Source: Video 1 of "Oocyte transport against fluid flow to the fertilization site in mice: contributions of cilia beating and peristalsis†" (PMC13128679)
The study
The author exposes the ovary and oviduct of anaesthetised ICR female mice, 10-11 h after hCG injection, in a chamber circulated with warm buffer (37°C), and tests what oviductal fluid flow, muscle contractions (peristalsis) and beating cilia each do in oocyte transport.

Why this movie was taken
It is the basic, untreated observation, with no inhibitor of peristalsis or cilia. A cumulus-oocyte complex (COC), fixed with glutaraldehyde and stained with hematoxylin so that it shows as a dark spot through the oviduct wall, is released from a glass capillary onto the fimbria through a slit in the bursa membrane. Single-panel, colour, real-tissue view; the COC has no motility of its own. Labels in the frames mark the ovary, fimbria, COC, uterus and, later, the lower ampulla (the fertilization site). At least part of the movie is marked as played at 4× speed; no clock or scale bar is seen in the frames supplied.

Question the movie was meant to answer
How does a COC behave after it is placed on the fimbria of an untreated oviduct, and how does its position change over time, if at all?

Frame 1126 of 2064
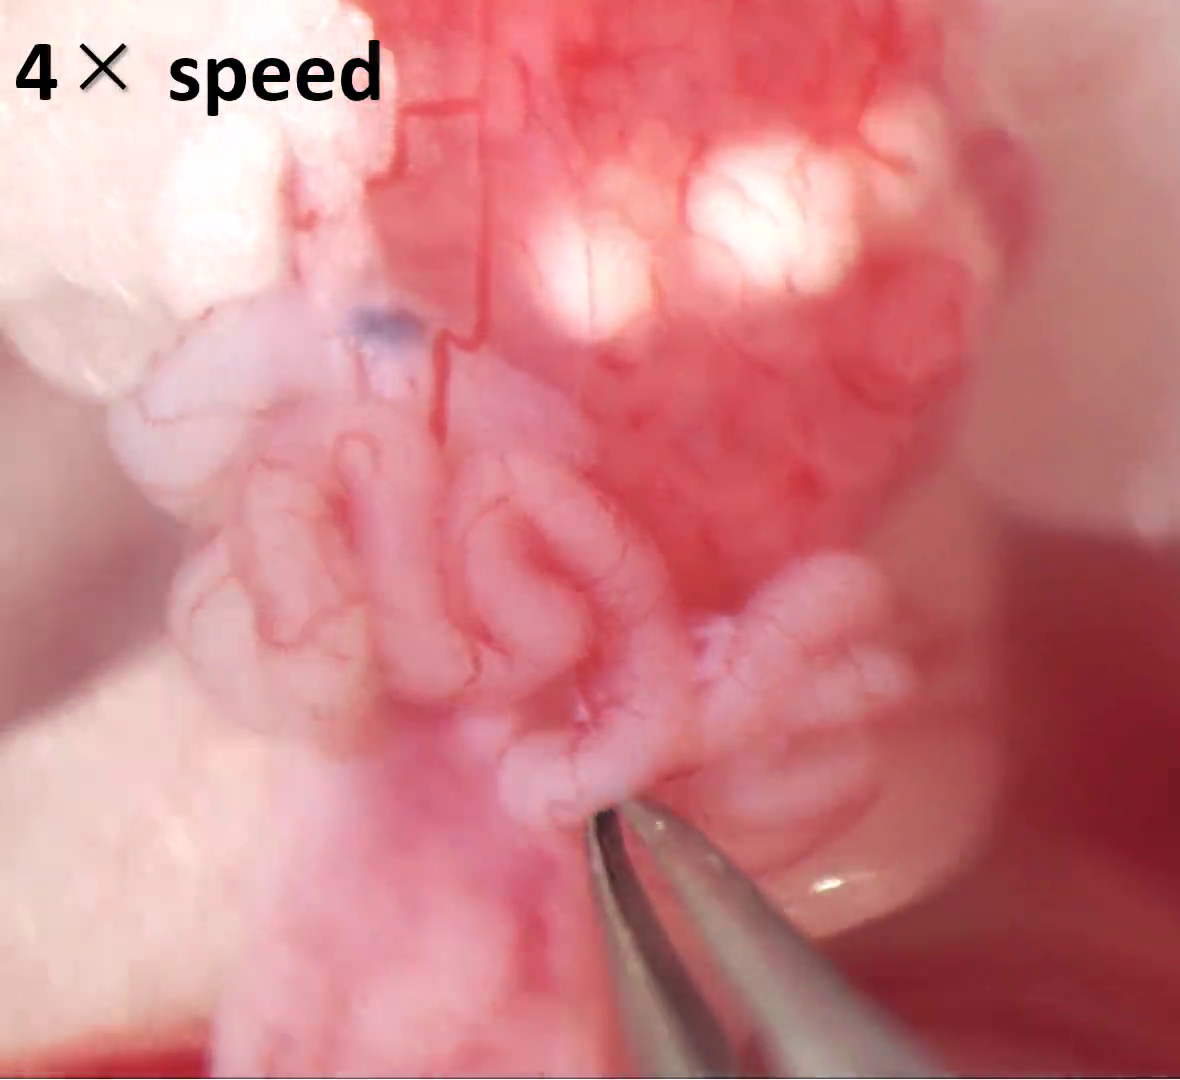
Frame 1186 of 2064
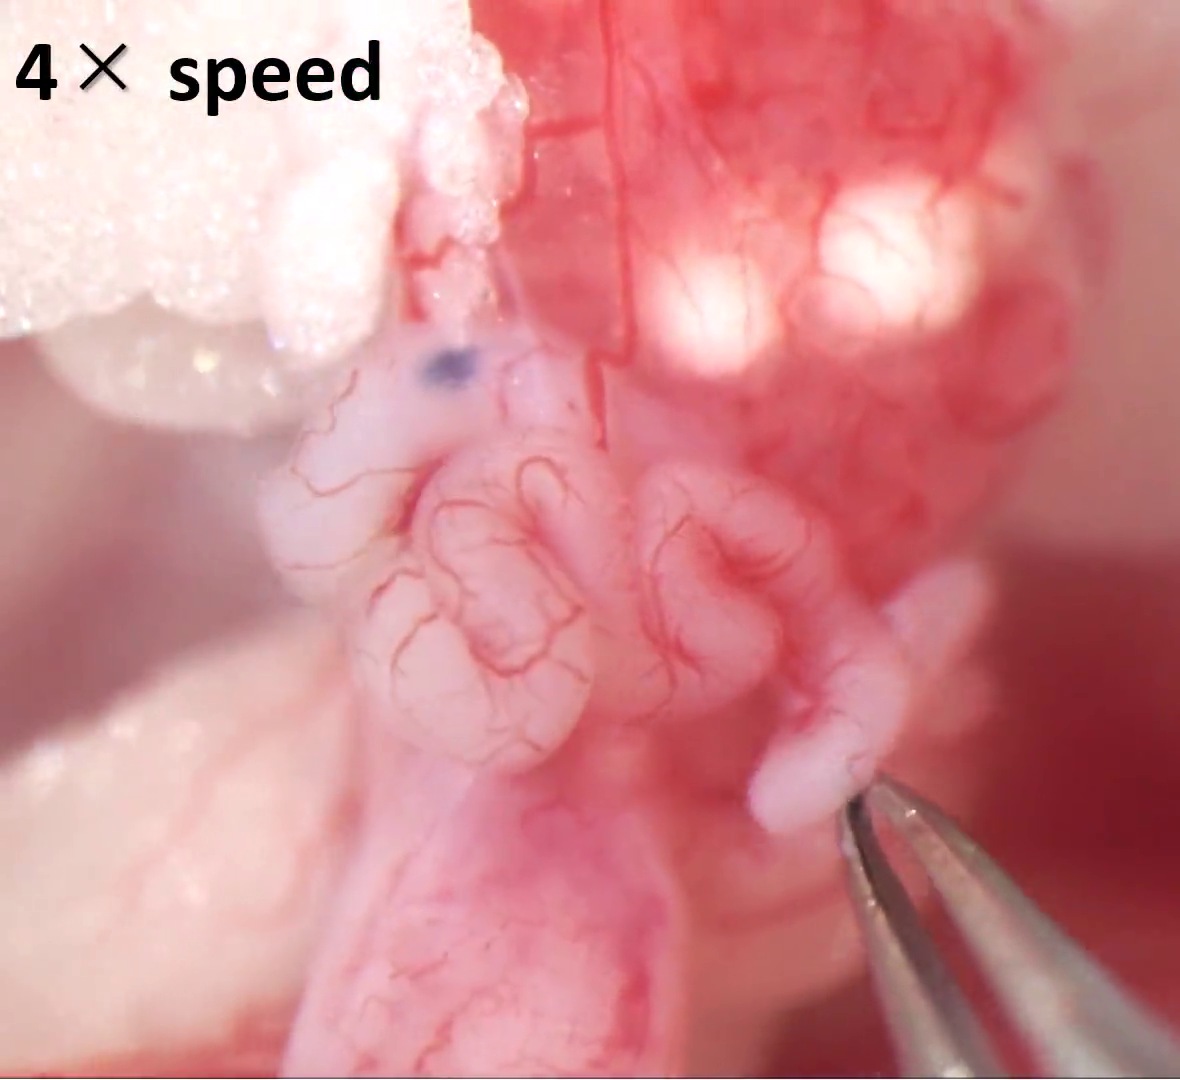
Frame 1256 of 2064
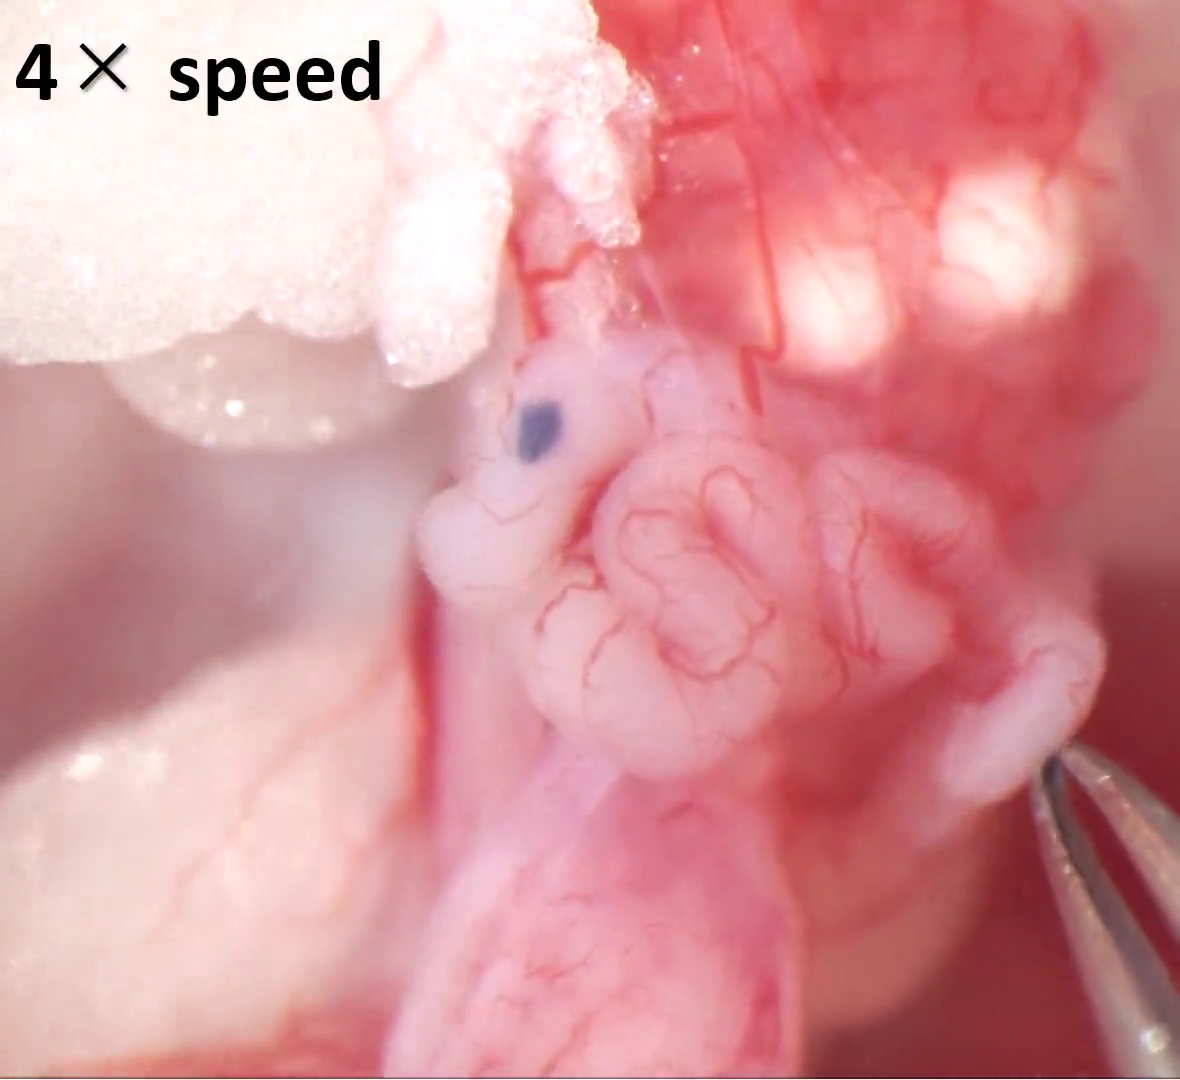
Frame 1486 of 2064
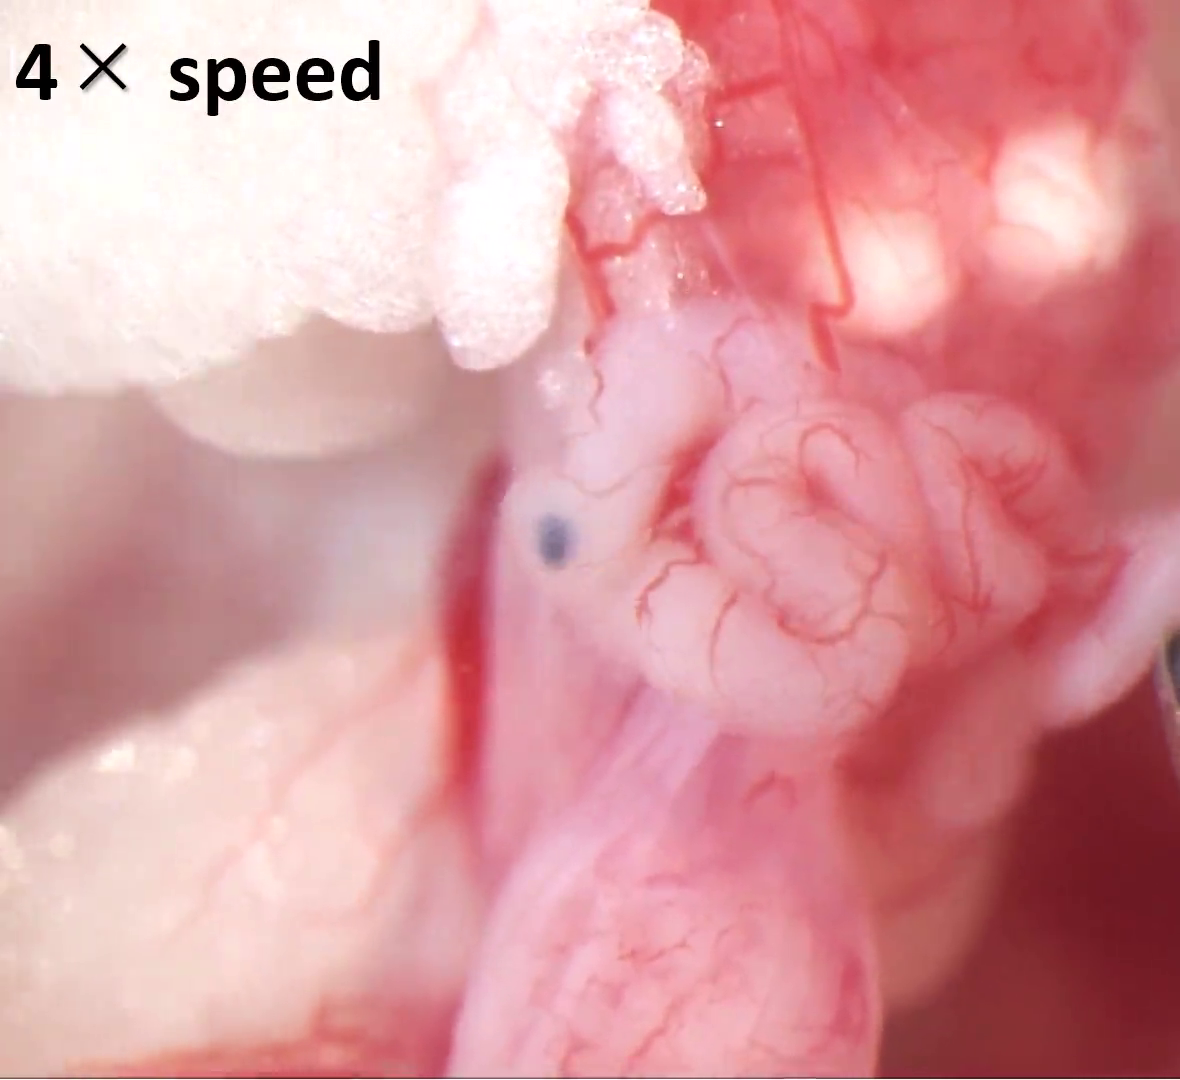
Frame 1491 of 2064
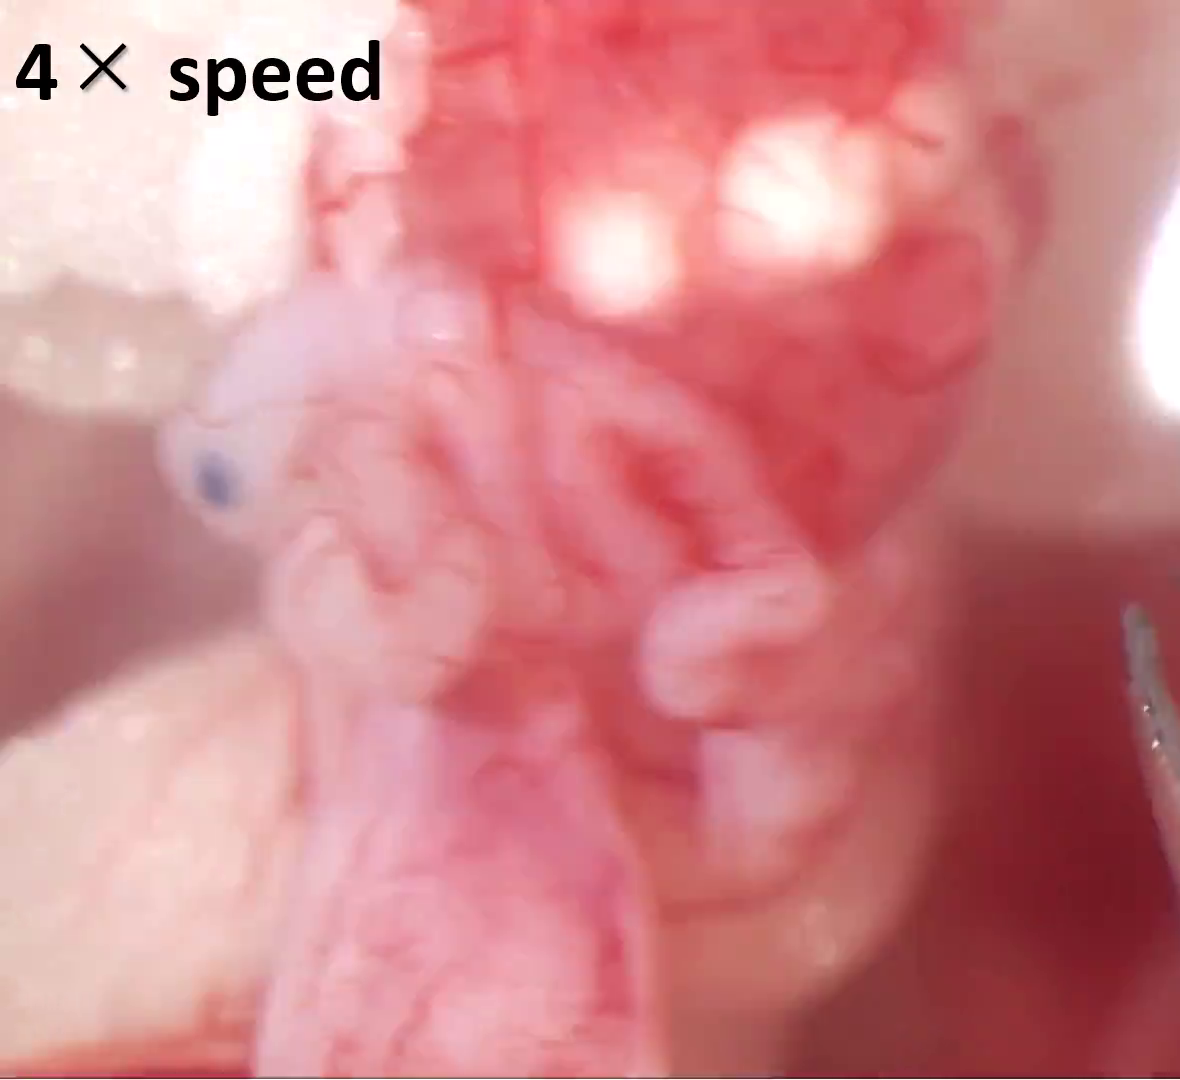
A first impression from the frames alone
Directional passage through two ampullary coils with no visible peristaltic wave or lasting backward step. Seen: the COC moves from behind the fimbria, round the pale outer loop and into the labelled lower ampulla. It moves relative to wall vessels and loop edges, and no constriction ring is resolved behind it. Known: ampullary muscle waves often give back-and-forth egg movement. Inference: a one-way driver such as ciliary sweeping of the cumulus matrix may suffice. Adovarian fluid flow, reported in other mouse work, would oppose this travel. The 4× playback should make slow muscle waves easier to see, but anaesthesia may have weakened them, and brief or shallow contractions could be missed.

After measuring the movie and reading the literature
Egg cluster advances steadily despite oviduct contractions
In one untreated mouse oviduct the stained egg cluster moves from the funnel to the fertilization site with no lasting retreat, while the moving wall rocks it back and forth; the source paper already reports this and concludes that cilia, not muscle, drive it forward.

Missing tests first. Nothing in this movie tests cause: no inhibitor, tracer or view of cilia. The reader's refuting test, a narrowing just behind the complex, I tried in one segment: width 118 px before large advances against 116 px otherwise (14 and 45 steps). That measure has no positive control, so a shallow constriction stays open.

What is seen: one stained cumulus-oocyte complex in one untreated oviduct travels through the outer loop and bend into the lower ampulla. In 2 of 2 tracked segments it advances against a wall landmark, about 180 px and 47 px, without lasting retreat. Between them forceps move the tissue and the complex is faint for a while; that stretch rests on views against vessels.

The claim of no visible muscle activity does not hold. The wall deforms by about 5 px per 0.67 s here and in the other untreated movie, against 2.6 px in the one short-nicardipine movie; in calm steps 3.5-4.9 against 1.2 px. The complex is rocked back by up to 23 px, against 9 px. Against this: body jerks raise deformation under nicardipine too, the largest spikes fall on blurred frames, and the untreated ink movie rocks less, 14 px. I attribute the difference to muscle because the paper counts contractions falling to zero under this drug.

The reader's inference of a ciliary driver against ovary-ward fluid is supported by the sister movies, one per condition. Under nicardipine the complex glides on; after vanadate it rocks with 3 px net displacement; ink streams past it towards the fimbria. The paper's counts agree: 6/6 untreated and 5/5 nicardipine complexes arrive, 0/6 after vanadate at the upper ampulla. After an hour of nicardipine 2 of 6 stall, so muscle helps indirectly by keeping the lumen narrow.

All of this is the paper's own result. Its text describes pendulum-like oscillation every 10-20 s, and Figure 1D is the trajectory of this very movie with arrows at those oscillations. My faster rocking, about 7 s, depends on an estimated frame rate and imperfect registration, so I claim no new rhythm.

Verdict: directional passage real, ciliary reading supported but not tested here, absence of peristalsis a limit of viewing stills. Already in the source paper; low interest.

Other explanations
1) Peristalsis pushes the COC. For: wall deforms; prolonged muscle block impairs transport. Against: advance survives short nicardipine (1 movie; 5/5 in Table 1), rocking without cilia gives no net advance (1 movie; 0/6), no narrowing behind the COC before large advances in the one segment measured, though that test lacks a positive control. About 3%. 2) Inward bulk flow carries it. Against: ink flows to the ovary in the 1 movie that tests it. About 1%. 3) Handling or camera repositioning makes the motion. Forceps shift tissue at 1489-1541, but the COC advances against the wall in both tracked segments. About 1%. 4) Cilia plus a direct contractile contribution in the normal oviduct: not excluded by inhibitor data alone; the paper reports an indirect role only. About 5%. For the no-peristalsis claim itself, the best explanation is under-detection in stills with body jerks and defocus.

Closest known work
PMC13128679 (source paper, opened, Figs 1-6 and Supplemental 1-3): same movie, same one-way passage, same ciliary interpretation, same tests the reader proposed; differs only in reporting the peristalsis and pendulum motion that the reader did not see. Nothing is left as new. PMC4450483 (opened, passages only): progesterone antagonists speed mouse COC transport; no COC tracking against contractions in the passages read. Halbert et al. (rat, rabbit) and Dixon et al. (isolated mouse oviduct, opposite result): known only as cited in the source paper, not opened. PMC7902839 (not opened, listing only): Adgrd1 and oviductal fluid flow in mouse embryo transit, a different stage.

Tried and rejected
Tube width behind and ahead of the COC: no link to advance in Video 1, but no positive control, and in the ink movie only 18-41 of 90 frames were valid, so it is reported as inconclusive. First automatic COC detector often took fat or background; first tracker lost the COC after about frame 1650; neither set of COC positions used. Two heavy runs returned no output, replaced by checks. Landmark-to-landmark distance varied (detrended sd 3-4 px) but only 42/61 and 83/130 frames matched well, so not relied on. Nicardipine residual rms (20 px) is inflated by smoothing round a curved path. Bulk frame jumps were not counted as peristalsis. Not run: registration that removes breathing, and automatic tracking of Video 7.

